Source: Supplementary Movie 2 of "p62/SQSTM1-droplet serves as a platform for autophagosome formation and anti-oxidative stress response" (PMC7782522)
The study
The authors examine the p62/SQSTM1-positive structures found in the cytoplasm, asking about their physical properties, how autophagy deals with them and what they do in cells. They use the human hepatocellular carcinoma line Huh-1, which expresses high levels of endogenous p62, as well as other cells, mice and purified proteins.

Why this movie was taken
It is part of the basic description of the physical nature of p62 structures. Huh-1 cells were transfected with GFP-p62; 24 h later they were lysed, and the GFP-p62-labelled structures were isolated and mixed with 1,6-hexanediol (final concentration 10%), an aliphatic alcohol used to tell liquid droplets from aggregates. The sample is therefore isolated material, not living cells. Single panel, confocal fluorescence shown in greyscale; bright signal is GFP-p62. The printed clock runs from 15 min 0 s to 21 min 0 s over 73 frames (about 5 s per frame if evenly spaced). When the alcohol was added relative to this clock is not stated. Scale bar 2 µm.

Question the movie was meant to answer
How do isolated GFP-p62 structures behave in 1,6-hexanediol: does their shape, size or brightness change or stay the same, and if it changes, when?

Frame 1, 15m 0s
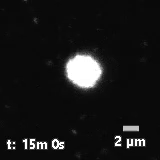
P62 molecules hold this body together outside the cell: GFP-p62 is still concentrated in one compact, nearly round structure about 4 µm across, while the surrounding lysate holds only faint specks, perhaps small p62 assemblies or fragments. From other work, p62 polymerises through its N-terminal PB1 domain into filaments, and its C-terminal UBA domain binds ubiquitin chains. Multivalent binding between the two cross-links the filaments into condensates, which also gather partners such as NBR1 and KEAP1 and can be taken up by autophagy through p62's LC3-interacting region.

With the cell lysed, there is no fresh synthesis, ATP-driven remodelling or autophagy to maintain the body, so its persistence depends on its own contacts and the buffer. 1,6-Hexanediol weakens hydrophobic contacts; many liquid droplets dissolve in it, whereas solid aggregates tend to resist. It is an imperfect test, since gel-like or strongly cross-linked condensates can resist too.

At 15 min the structure is intact. The rounded outline fits surface tension in a liquid, but shape alone cannot exclude a gel or aggregate, and the slightly uneven edge is too weak to call dissolution. Because the signal is saturated, early loss of p62 from the interior could go unseen. Whether the alcohol is already present is unknown.

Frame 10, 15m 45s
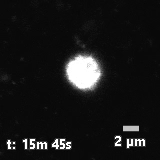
The p62 body still holds together, but it may be starting to lose material locally. Its diameter and rounded outline barely change over these 45 s, so most of the cross-links between p62 filaments and ubiquitin chains are evidently holding. In the latest frame, though, a small patch near one side drops below saturation and the neighbouring margin looks slightly notched.

If the patch persists, GFP-p62 is probably thinning there, as expected if hexanediol loosens weak contacts unevenly through a dense network. A slight roll or focus shift could also expose a less dense region that was there all along, and since the patch is clear only in this frame, I would not yet call it dissolution. The saturated remainder could be losing p62 unseen.

The faint specks change position between frames while the large body stays nearly in place, which fits small assemblies diffusing freely in the lysate. Nothing shows that they were shed from the body.

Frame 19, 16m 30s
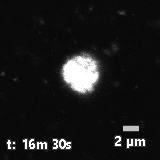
The p62 body now seems to be loosening from within while remaining one piece. The thin patch persists and spreads from a small spot into a mottled region across one side, so a passing fluctuation is less likely than I allowed earlier. The body does not shrink; it becomes slightly broader, most clearly along one axis, and its margin grows more uneven.

Thinning with slight expansion fits a p62-ubiquitin network that is swelling as some contacts give way, rather than a droplet dissolving steadily inward from its surface. Hexanediol could be weakening the softer contacts while PB1 filaments and ubiquitin links hold the rest, but that is inference. Uniform bleaching could reveal pre-existing sparse regions but would not explain the broadening; slow rotation or focus drift might contribute to both.

Small clumps pass nearby and move on, with none visibly detaching from the body. Most of it remains saturated, so total p62 loss cannot be judged.

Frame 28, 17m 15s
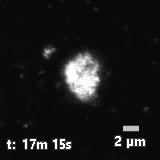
The p62 body is now clearly coming apart from within, though still as one connected piece. The thin region stays on the same side and deepens until about 17 min, then thinning reaches the middle and far end within some 15 s, leaving two dense lobes in a looser, granular meshwork. Because the thin side holds its place as it spreads, simple rolling becomes less likely, and uniform bleaching would not stretch the body from roughly 5 to 6 µm.

A simple liquid droplet would be expected to round up as it dissolved. This one lengthens and roughens, so the p62-ubiquitin network is probably losing cross-links unevenly while PB1 filaments or denser clusters keep their hold, as in a gel-like condensate. Hexanediol is the likely cause, but without an untreated body for comparison this remains inference.

A clump over 1 µm wide lies nearby by 17 min 10 s, already separate; it may be a shed fragment or a drifting assembly. Swelling and net p62 loss cannot yet be separated.

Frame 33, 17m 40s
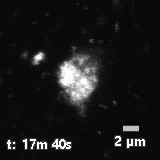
The p62 body keeps loosening and now begins to fray at its margin. Its thin sector widens, and of the two dense lobes one holds while the other shrinks to a small spot in the granular meshwork, so cross-links are being lost unevenly rather than peeled from the surface. The saturated area falls by about a third while the total GFP-p62 signal in the plane holds steady, so part of this dimming is probably p62 spreading out rather than leaving. The body hardly widens, varying between about 4.4 and 4.8 µm from frame to frame, and most of its slight growth is along its long axis and into the frayed margin.

A ragged projection appears on the thin side at 17 min 30 s but does not persist. By 17 min 40 s a faint tail extends from one end and a small tuft from the other. These look like p62 strands or clusters pulling loose from a softened network, making outright shedding more plausible, though no piece is seen to detach. Faint specks, some elongated, also seem more numerous nearby; they could be released filament bundles or drifting material.

The separate clump flickers without steadily fading, probably by tumbling through focus, and so does not yet show dissolution.

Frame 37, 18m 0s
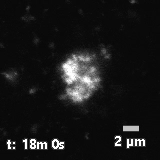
The p62 body keeps coming apart from within and may be starting to lose material as well. Its outline stays at about 5 by 6 µm, yet the saturated lobe shrinks and breaks into smaller patches, and the total GFP-p62 signal in the plane is about 15% below its level at 17 min 45 s. In-plane swelling alone no longer explains the dimming. GFP-p62 could be leaving as monomers or small filaments, but a brief dip at 17 min 30 s recovered, so tilting or spreading out of the focal plane could equally account for a drop of this size.

A second thin pocket opens beside the main lobe by 17 min 50 s and becomes a notch by 18 min, leaving dense strands around sparse pockets. This resembles a cross-linked network coarsening as its weaker regions give way; a fluid would be expected to fill such gaps.

The tail flickers, sharpens by 17 min 55 s and is gone at 18 min, so it may have broken off, folded back or moved out of focus. A granular clump now sits beside the thin side, where a small protrusion appeared 5 s earlier. It could be a shed piece, but similar clumps drift past. The earlier bright clump vanishes abruptly after 17 min 45 s, which suggests drift rather than dissolution.

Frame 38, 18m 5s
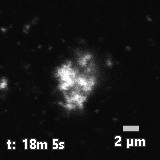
The p62 network is now giving way along its weak zones, and the body is separating into clusters with only sparse material between them. Within 5 s the rim joining the main lobe to the patch at one end thins into a gap, leaving that patch attached by at most a faint haze. The remaining lobes stay linked by dimmer strands. The body lengthens from about 6.3 to 7.4 µm with little change in width, so these clusters are probably moving apart as the few links between them fail. Their ragged edges do not round up, as freely flowing liquid fragments would be expected to.

The dense lobes do not dim further, the one opposite the isolated patch even brightens, and the total signal in the plane recovers slightly. Net p62 loss is therefore not established: redistribution, tilting or a focus shift could account for the lower signal at 18 min. The clump beside the thin side remains separate, and its origin is still unresolved.

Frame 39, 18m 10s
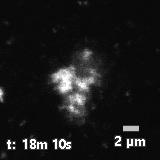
The p62 network is now spreading apart as clusters rather than only stretching along one axis. Over 5 s the body lengthens from about 7.5 to 9 µm and also widens, by roughly 1 µm, with hardly any fall in the total GFP-p62 signal. The main lobe shifts outward, the patch at the far end shrinks and moves away across a wider gap, and the lobe at the opposite end splits into two clumps with a faint fringe beyond. Clusters moving in different directions are hard to explain by simple tilting, so the links between them are probably failing.

The main lobe stays the densest part, although little of it is still saturated, so its internal contacts, perhaps PB1 filaments with tighter ubiquitin cross-links, seem to outlast those between lobes. The central lobe is drawn into a bent, strand-like arm and does not round up, again more like a softened gel than a flowing liquid. Haze around the end patches could be dispersing p62 or out-of-focus material. The clump beside the thin side has left its position, so it was not firmly tethered there.

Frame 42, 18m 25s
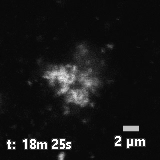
The densest part of the p62 network is now loosening too. Over 15 s the main lobe goes from a dense mass with a few saturated patches to a wholly unsaturated, porous, granular meshwork with an irregular edge. Because most lobes dim, the total GFP-p62 signal in the plane falls by about a fifth and the body no longer spreads much, net loss of p62 from this plane becomes more likely. Spreading in depth or bleaching could still contribute.

The far patch fades into haze, probably as its p62 disperses into pieces too small to resolve or leaves focus. The central arm first stretches outward, then breaks into bright spots and blurs by 18 min 25 s. The two clumps at the opposite end rejoin within 5 s, so their split was not a lasting separation, and small pieces now lie just beyond that lobe, probably shed from it. The lobes shift and deform without rounding up, which suggests flexible links between surviving p62 clusters.

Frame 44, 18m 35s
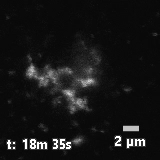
The p62 body is now opening into a branched chain of clusters, as its main lobe breaks up. At 18 min 30 s that lobe and the central arm still form one dense band. Five seconds later a pocket about 2 µm wide splits the band, leaving only a thin arc and haze around it. The lobe's outer end becomes a separate knot on a narrow bridge, and the dense part of the body widens from about 7 to 9 µm. Links between clusters are probably failing faster than contacts within them, with the stretched bridges a sign of residual filament or ubiquitin cross-links.

The central arm is compact and bright again, so its earlier blur was at least partly motion or focus, not lasting dissolution. The opposite lobe narrows into a necked, frayed strand. Dense area shrinks overall, which fits further dispersal, though depth changes still contribute. A small clump beside the outer end at 18 min 30 s could have been shed or drifted in; it may be the knot's faint tail now.

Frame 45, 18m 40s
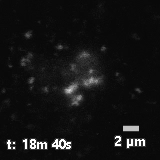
The p62 chain on the main-lobe side disappears from view within 5 s, partly through breakup and probably partly by leaving focus. The outer knot, its bridge and the thin arc are gone as a connected structure, and the total GFP-p62 signal in the plane falls by roughly 40%. That is far more abrupt than the preceding decline and too sudden for p62 to have simply dissolved at the earlier pace, so part of the flexible chain may have swung above or below the plane. Broad haze over its former place fits out-of-focus network as well as finely dispersed p62.

Several separate clumps, mostly about 1 µm or smaller, now lie in and around that place. Particles this small could diffuse a few micrometres in 5 s, so some may be pieces freed as residual cross-links failed, although none can be matched to a particular lobe.

The part still in focus spans only about 5 µm: the central arm, one neighbouring lobe and the smaller frayed lobe, divided by dim gaps. The arm stays bright and compact, so contacts within clusters still seem to outlast those between them.

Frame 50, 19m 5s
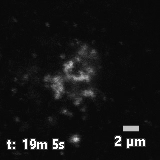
The surviving p62 network is flexing and opening out, with no steady dissolution over these 25 s. By 18 min 45 s the lobes that looked separated have joined into a bent band, and the total GFP-p62 signal in the plane partly recovers; it then stays nearly level to 19 min 5 s. The band becomes a V-shaped strand around a small pore at 18 min 55 s, then a folded ribbon, and by 19 min 5 s a ring-like arc with looser clumps around it. The strands bend and branch without rounding up, as expected of filament clusters joined by a few flexible links, although rotation through the focal plane also changes their apparent connections.

A beaded chain briefly reappears on the main-lobe side at 18 min 55 s. The chain's disappearance at 18 min 40 s was therefore at least partly a loss of focus, and much of the haze was probably out-of-focus network, since granular clusters now occupy its place. The latest separation may likewise be temporary.

A compact clump that appeared nearby at 18 min 50 s remains bright, so dense p62 assemblies can persist here for at least 15 s; its origin is unseen.

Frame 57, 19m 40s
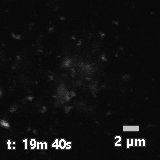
The p62 network is now coming apart into small clusters, and this breakup builds across successive frames. The ring-like arc becomes a branched strand with a detached lobe by 19 min 10 s, then a row of loosely joined clumps that separate and partly rejoin. At 19 min 30 s a faint beaded chain still joins clusters across nearly 5 µm, but by 19 min 35 s only pieces of about 2 µm or less remain in focus, and at 19 min 40 s these give way to dim haze and scattered specks. The total GFP-p62 signal in the plane falls by about two thirds over this interval. The links between clusters are probably mostly failing, letting the pieces diffuse away in all directions.

The specks, many irregular or elongated, surround the former body more widely and are about twice as many as in the first minute of the recording, supporting release of p62 fragments, although none can be traced from its source. They are no dimmer than the early specks, and a bright compact clump lies at the field's edge, so uniform bleaching is an unlikely main cause. The remaining haze could be finely dispersed p62 or network below focus, so complete dissolution is not shown. If hexanediol is the cause, it seems to break the network into assemblies that last somewhat longer than the whole.

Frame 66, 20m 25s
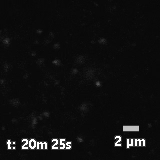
The p62 body disperses as a connected structure, and its remnants thin out. At 19 min 45 s compact clumps sharpen where there had been haze, and at 19 min 50 s some line up as a short chain about 3 µm long while the total signal stays level, so some network had been out of focus rather than dissolved. By 19 min 55 s only clumps of about 1.5 µm with a hazy fringe remain. One of similar size, with its fringe, is in focus again at 20 min 5 s, near an elongated piece almost 2 µm long. From 20 min 15 s every piece is about 1 µm or smaller.

These pieces change position from frame to frame, some elongated, and none visibly grows back into a larger body. With the network links weakened, probably by hexanediol, they seem to diffuse apart. By 20 min 25 s they are fewer, with only faint patches of haze, and the total GFP-p62 signal in the plane is about a third of its 19 min 50 s level. Further dissolution into unresolved p62 would explain this, but so would escape from the thin focal plane, drift or bleaching. The surviving specks show that disassembly is extensive but not demonstrably complete.

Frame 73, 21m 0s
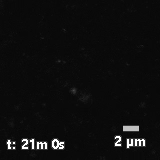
The p62 body does not reassemble, and its dispersed remnants keep thinning out. Small clumps, some paired or elongated and about 1 µm long, still cross the focal plane between 20 min 45 s and 20 min 55 s, but by 21 min only one dim clump, a neighbouring hazy patch and a few faint specks remain, with about 1% of the starting signal in the plane. The surrounding specks are now no more numerous than before the breakup, so the released assemblies are also leaving view. The decline is uneven because pieces enter and leave focus, so it does not measure dissolution of individual clusters. Diffusion away from the former body probably accounts for much of it, with some further breakdown into unresolved p62 possible.

Over the six minutes, a compact body loosened from within while it lengthened, then split into flexibly linked clusters and dispersed, mostly between 18 and 20 min. That sensitivity argues against a hexanediol-resistant solid aggregate and supports a condensate held partly by weak contacts, probably gel-like given its ragged, non-rounding fragments. Without an isolated, untreated body or the time of addition, neither hexanediol's causal role nor the delay before its effect can be fixed from this movie alone.

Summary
P62 molecules form these bodies by combining PB1-driven filament assembly with UBA-ubiquitin cross-links, as known from other work (PMC5939046, PMC8649403). Once isolated, a body has only its own contacts and the buffer to hold it together. At 15 min 0 s this one is a compact, nearly round mass about 4.4 µm across, with GFP-p62 saturating the detector. It changes little until about 15 min 45 s, when a thin patch appears on one side and then spreads. By 17 min 40 s the body is a granular meshwork, longer but hardly wider, with no fall in recorded signal. By 18 min 10 s it is a set of ragged lobes spanning about 9 µm. The signal in the plane then falls steeply, and between 18 min 40 s and 19 min 5 s it holds roughly level while strands bend, separate and rejoin without rounding up. The network breaks into clumps by 19 min 40 s, although a short chain returns to focus at 19 min 50 s. From 20 min 15 s all pieces are about 1 µm or smaller, and by 21 min about 1% of the signal remains. Weak contacts probably failed first between clusters, then partly within them.

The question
The structure does not stay the same: its shape, size and brightness all change. It is intact at 15 min 0 s, thins locally from about 15 min 45 s to 16 min 30 s, is longer and granular at 17 min 40 s, splits into lobes by 18 min 10 s, is a folded strand with loose clumps at 19 min 5 s, is in small pieces by 19 min 40 s and is almost gone from view at 21 min. The movie clearly shows disassembly of this one body, and answers the wider question only partly. Sensitivity to 10% hexanediol argues against a resistant solid aggregate and fits a condensate, probably gel-like. In a companion movie, untreated GFP-p62 bodies in Huh-1 cells stay compact for 3 h, but they are not isolated, so they are not a matched control. This movie lacks such a control, other bodies and the time of addition. Saturation hides early p62 loss, and focal drift and movement in depth confuse later loss; bleaching is unlikely to dominate, because late specks are as bright as early ones.

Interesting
1. Disassembly starts on one side and works through the interior, leaving ragged lobes that do not round up. The p62 network may be uneven in cross-linking and behave as a gel. A companion movie fits this: a spot bleached in a p62 body takes about 4 min to even out, and slow recovery is known from other work (PMC5939046). I am moderately sure; 10% alcohol might itself alter the material. Unsaturated 3D imaging, and FRAP and fusion assays on isolated bodies before and during treatment, would test this.

2. The body's outline grows by about 15-20% as it thins, almost entirely along one axis; it widens only from 18 min 10 s, as lobes move apart. Some contacts may fail while filaments keep the network joined. I am moderately sure of the lengthening, less of its cause, since flattening or tilting would look similar. Volume and total fluorescence from z-stacks, compared in PB1 and UBA mutants, would separate these.

3. Small, sometimes elongated assemblies roughly double in number around the body as it breaks up, then also disappear from view. They could be released PB1 filament bundles: PB1 contacts are electrostatic (PMC6978347), and in other systems hexanediol spares charge-driven condensates (PMC12084347). I have low confidence, because specks were present from the start and none was traced to the body. Electron microscopy of treated samples, PB1 mutants and sedimentation would test it.

